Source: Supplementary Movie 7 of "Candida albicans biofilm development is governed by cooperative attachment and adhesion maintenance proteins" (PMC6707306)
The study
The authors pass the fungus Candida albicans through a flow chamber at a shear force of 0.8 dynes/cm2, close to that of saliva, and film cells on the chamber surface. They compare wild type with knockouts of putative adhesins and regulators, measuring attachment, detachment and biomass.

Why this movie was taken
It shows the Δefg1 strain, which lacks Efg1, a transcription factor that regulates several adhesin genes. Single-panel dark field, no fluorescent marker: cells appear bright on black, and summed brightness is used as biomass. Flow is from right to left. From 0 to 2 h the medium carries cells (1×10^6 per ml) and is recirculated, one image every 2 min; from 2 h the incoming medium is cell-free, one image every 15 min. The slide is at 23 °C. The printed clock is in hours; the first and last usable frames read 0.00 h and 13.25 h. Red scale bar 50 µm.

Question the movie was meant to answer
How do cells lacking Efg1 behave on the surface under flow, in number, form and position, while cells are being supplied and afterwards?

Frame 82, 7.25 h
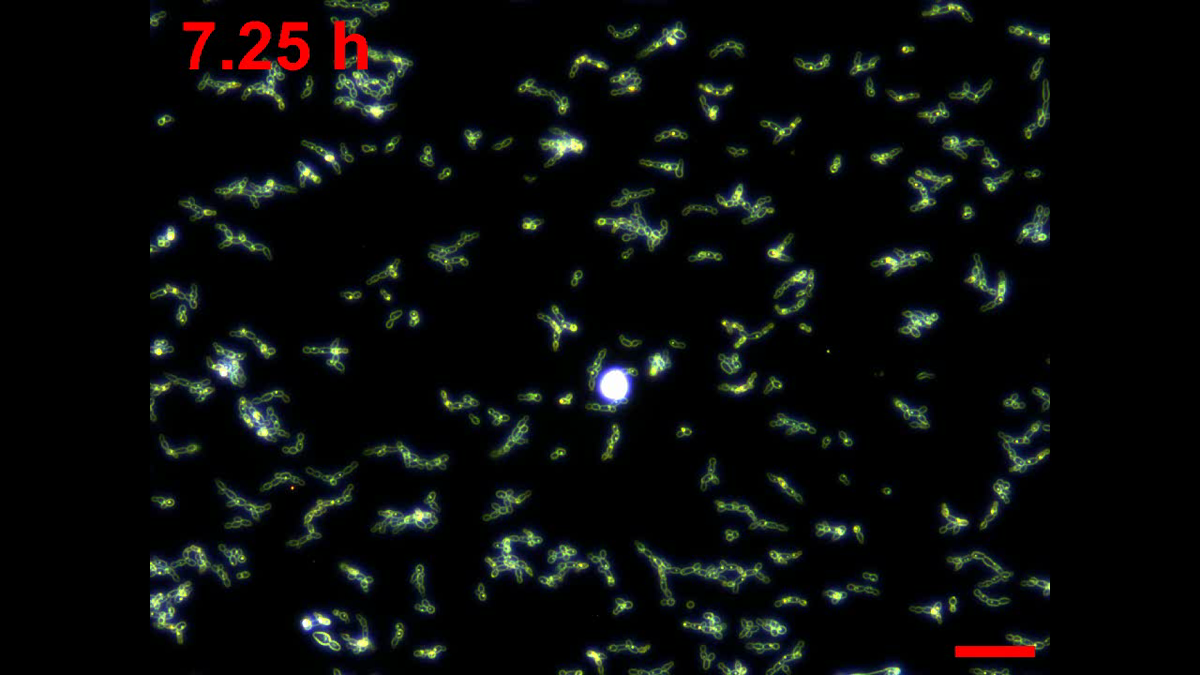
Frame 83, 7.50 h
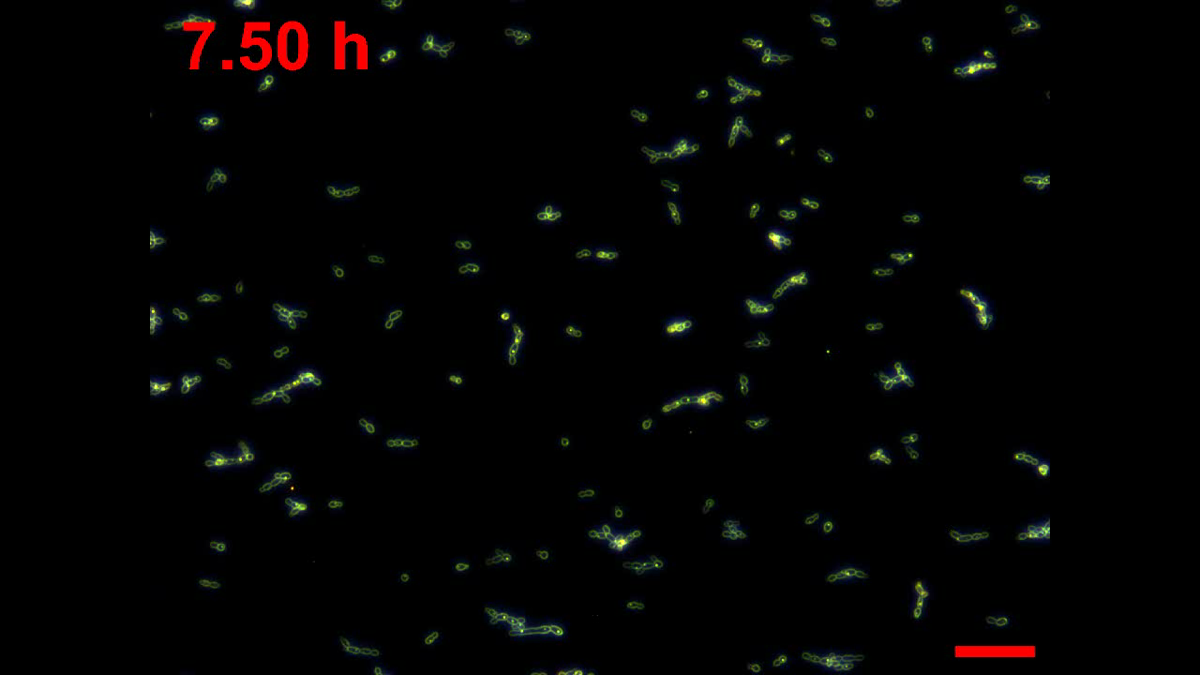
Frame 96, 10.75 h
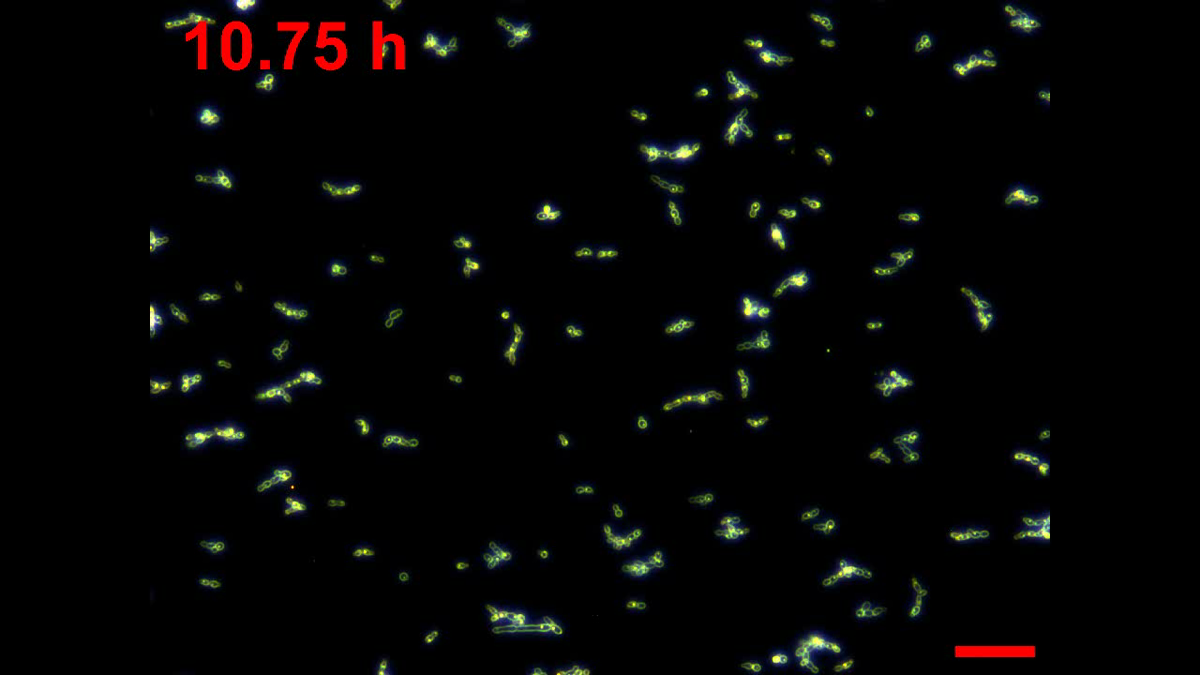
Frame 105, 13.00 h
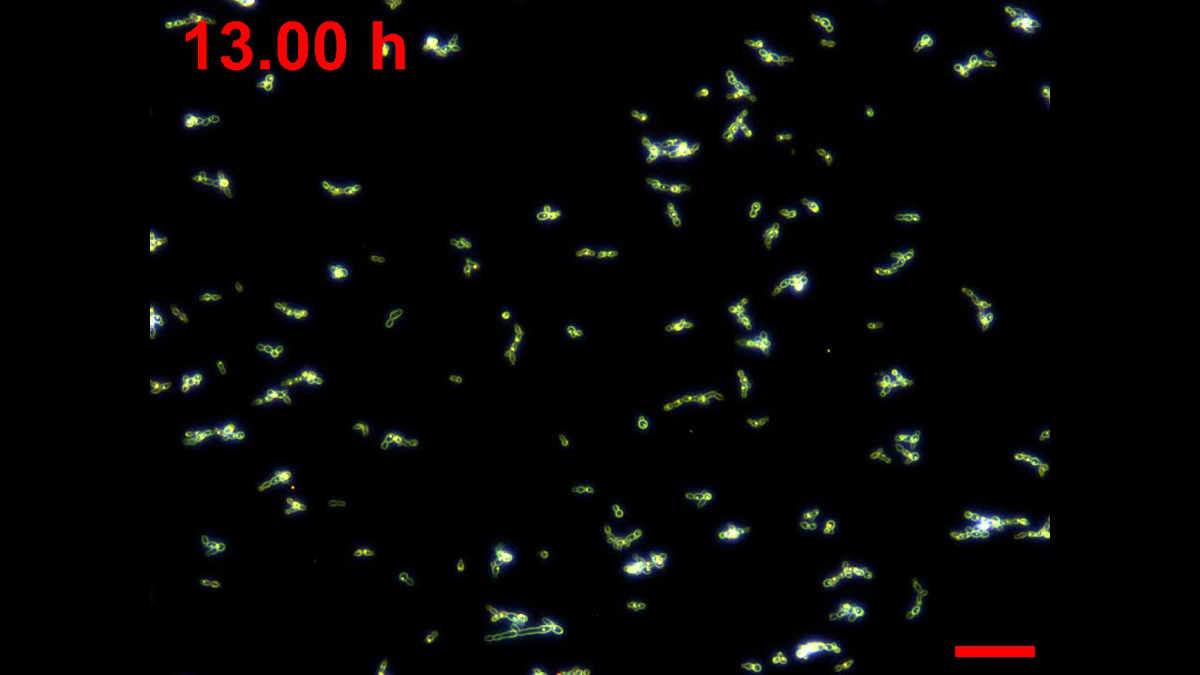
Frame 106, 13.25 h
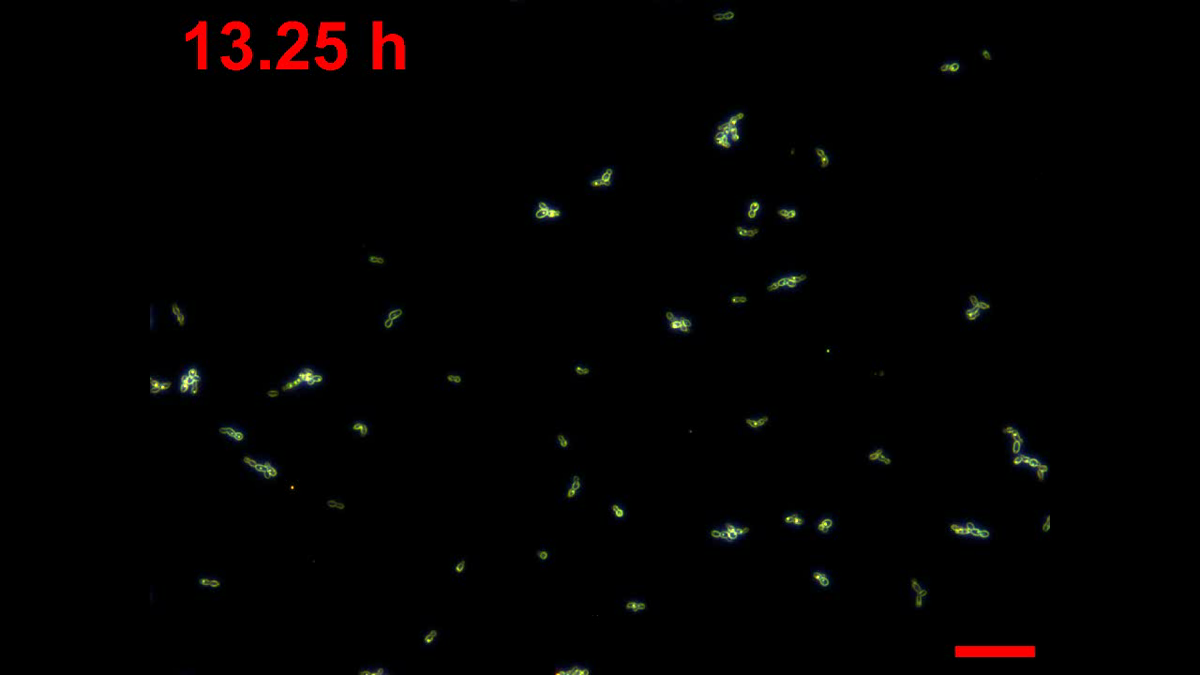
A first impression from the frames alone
Much of the replacement population barely divides for over five hours while a few neighbouring groups bud. Frames: the central row of cells keeps almost the same length and outline from 7.50 to 13.00 h, and several pairs and singles near it keep the same apparent cell number. A few groups below and upstream of it become clusters. Before 4.50 h, budding was widespread in the same flow. Knowledge: C. albicans yeast should complete at least one division in this time, even at 23 °C. Inference: many cells deposited at the 7.50 h clearance may be arrested, damaged, nutrient-limited or dead, or may shed every daughter. This would make failed regrowth a growth or viability defect as well as an adhesion defect, which the biomass readout cannot separate. The non-budding row already looks filled with bright grains at 7.50 h, while some budding groups look clear and faintly outlined, so internal scatter may mark the arrested state.

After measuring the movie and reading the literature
Growth of Efg1-lacking fungus fades in one film
In this one film of Candida cells lacking Efg1, most groups still on the surface (60 of 80) grew by less than a fifth between 10.5 and 13 hours, whereas most groups in the wild-type film kept growing strongly, so halted growth adds to lost grip; whether the gene or that run's conditions caused it is untested.

What cannot be tested here comes first: there is no viability dye, no replicate of this strain, no fast imaging and no change of medium. Cause is therefore open, and growth means the area of a group of cells.

The first reader saw that many cells left after the 7.5 h clearance hardly divide. The pixels agree. Cells at 7.50 h are nearly all in new positions. Of 78 groups followed in place to 13.00 h, 29 gained under 20% in area, 35 gained more, and 14 doubled. The central row keeps its shape while neighbours bud.

The static groups are the extreme of a wider slowing. Before 7.25 h about 111 of 129 groups gained more than half their area in 2.5 hours; afterwards 24 of 80, then 6 of 80, then 0 of 23. From 7.5 h the median hourly rate falls from 0.144 to 0.012. The slowing is not uniform: about 20 of 80 groups still gained a fifth or more late, and early growers partly continued. Rising brightness or piling up would not produce this, and only 4 of 32 static groups grew and then lost cells.

In the wild-type film about 17/20, 25/28 and 29/33 groups passed the same mark from 7.5 h on. Δbcr1 slowed to 0/13 and 0/12 but still crept upward. Against a link to these genes, Δhyr1 groups were static early (9/13 and 7/8) and later cells grew fast. Reddening of cells is not specific either: early Δhyr1 reddens too. The internal-grain marker is weak. Wild type was not faster early, and one wild-type threshold gave a late drop (n=14).

The source paper plots the stepped Δefg1 biomass (Fig. 4b) and assigns the late failure to weak adhesion maintenance. Detachment is real: area falls at 4.75 h (partly), 7.5 and 13.25 h. But between 7.5 and 13 h few groups leave, and most stop gaining. In this recording summed brightness mixes the two.

Growth medium is recycled. The group argued depletion is minor because division continued past 30 h, which does not exclude a fault in this run. Earlier viability loss of efg1 mutants over days on solid medium is a lead for a strain effect, not a test. Damage at the replacement may add a step.

Deciding test: run replicate Δefg1, Δbcr1 and wild type from a shared reservoir, score buds every two minutes, stain for viability, and swap in fresh medium at 10 h.

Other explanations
1. Damage or selection at the 7.5 h replacement (first reader's main version). For: median rate steps from 0.213 to 0.144 across it; 28 groups hardly grow from the start; early growers partly continue. Against: the median keeps falling for 5 h and Δbcr1 slows without such a replacement noticed in the frames viewed. 0.18 as main cause.
2. Shedding of every daughter. For: daughters detach in this system according to the paper. Against: 4/32 static groups show grow-then-lose; viewed outlines are stable. Loss between 15-min frames is not excluded. 0.05.
3. Recirculated medium, oxygen or flow change in this run. For: the slowing is shared by most groups; growth medium is recycled through four filters. Against: WT and Δywp1 keep growing in their own runs under the same protocol, and the laboratory reports WT division beyond 30 h. Neither tests this run. 0.5.
4. Threshold, focus or piling-up artefact. Brightness rises after 7.5 h, which would inflate area; three thresholds and small groups agree for Δefg1. 0.03.
5. Phototoxicity: WT grows under stated constant imaging conditions; new arrivals had not been lit in this field (inference). Low.
6. Survivor bias within 83-105: about 9 of 87 groups fail the overlap test, some perhaps only moved; too few to make the decline.

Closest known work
Nearest opened: PMC6707306, the source: same recording, late Δefg1 and Δbcr1 biomass failure reported as detachment. Left as new: a per-group measurement, in one movie, that retained groups slow down while few leave.
PMC5715965 (opened, passages): same flow system; biomass slope called growth rate; nutrient effect of recirculation judged minor because division continued beyond 30 h. No mutant arrest.
PMC6958490 (opened, passages): efg1/efg1 loses viability earlier than WT on solid media (day 12 vs 16). Same gene, but days not hours, and survival not growth.
PMC12970326 (opened, passages): starved C. albicans becomes quiescent and denser, partly budded. Same kind of state, different trigger; only a possible reason for changed scatter.
PMC2647545 (abstract only): whole early biofilm detaches under flow; matches clearance, not arrest.
PMC11115363 (abstract opening only): erg251 mutant, fewer biofilm cells with normal planktonic growth; different gene.
PMC8425484 (abstract only): EFG1/BCR1 in persister cells; not flow growth.

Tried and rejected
Stage shift at 7.5 h. Two-class split of dividing and arrested groups (one continuous peak). Position dependence (rho 0.15 and -0.04, not significant). Hot spot as brightness reference (a cell lay in the box). Threshold and piling-up artefacts for Δefg1.
Colour as an arrest marker: my earlier statement that only Δefg1 and Δbcr1 redden was wrong. Median red/green rises 0.70 to 0.79 in Δefg1 and 0.81 to 0.91 in Δbcr1, but also 0.74 to 0.78 in early slow-growing Δhyr1, then falls to 0.72 when growth starts; flat in WT and rapamycin. It may follow slow growth rather than genotype. Within movies it predicts growth in early Δbcr1 (rho -0.56, -0.55), not in later Δbcr1 (-0.13, 0.37, -0.20), not in early Δefg1, and not significantly in WT (0.10 to 0.30).
Weak comparisons: WT retains only 13 and 5 groups early; Δywp1 had under 4 retained groups in the 7.5-10 and 10.5-13 h fixed windows and 4 later (median 1.70x), so its continued growth rests on frame-to-frame rates of 0.30-0.42 per h. Δhyr1 likewise had too few in the two middle windows.

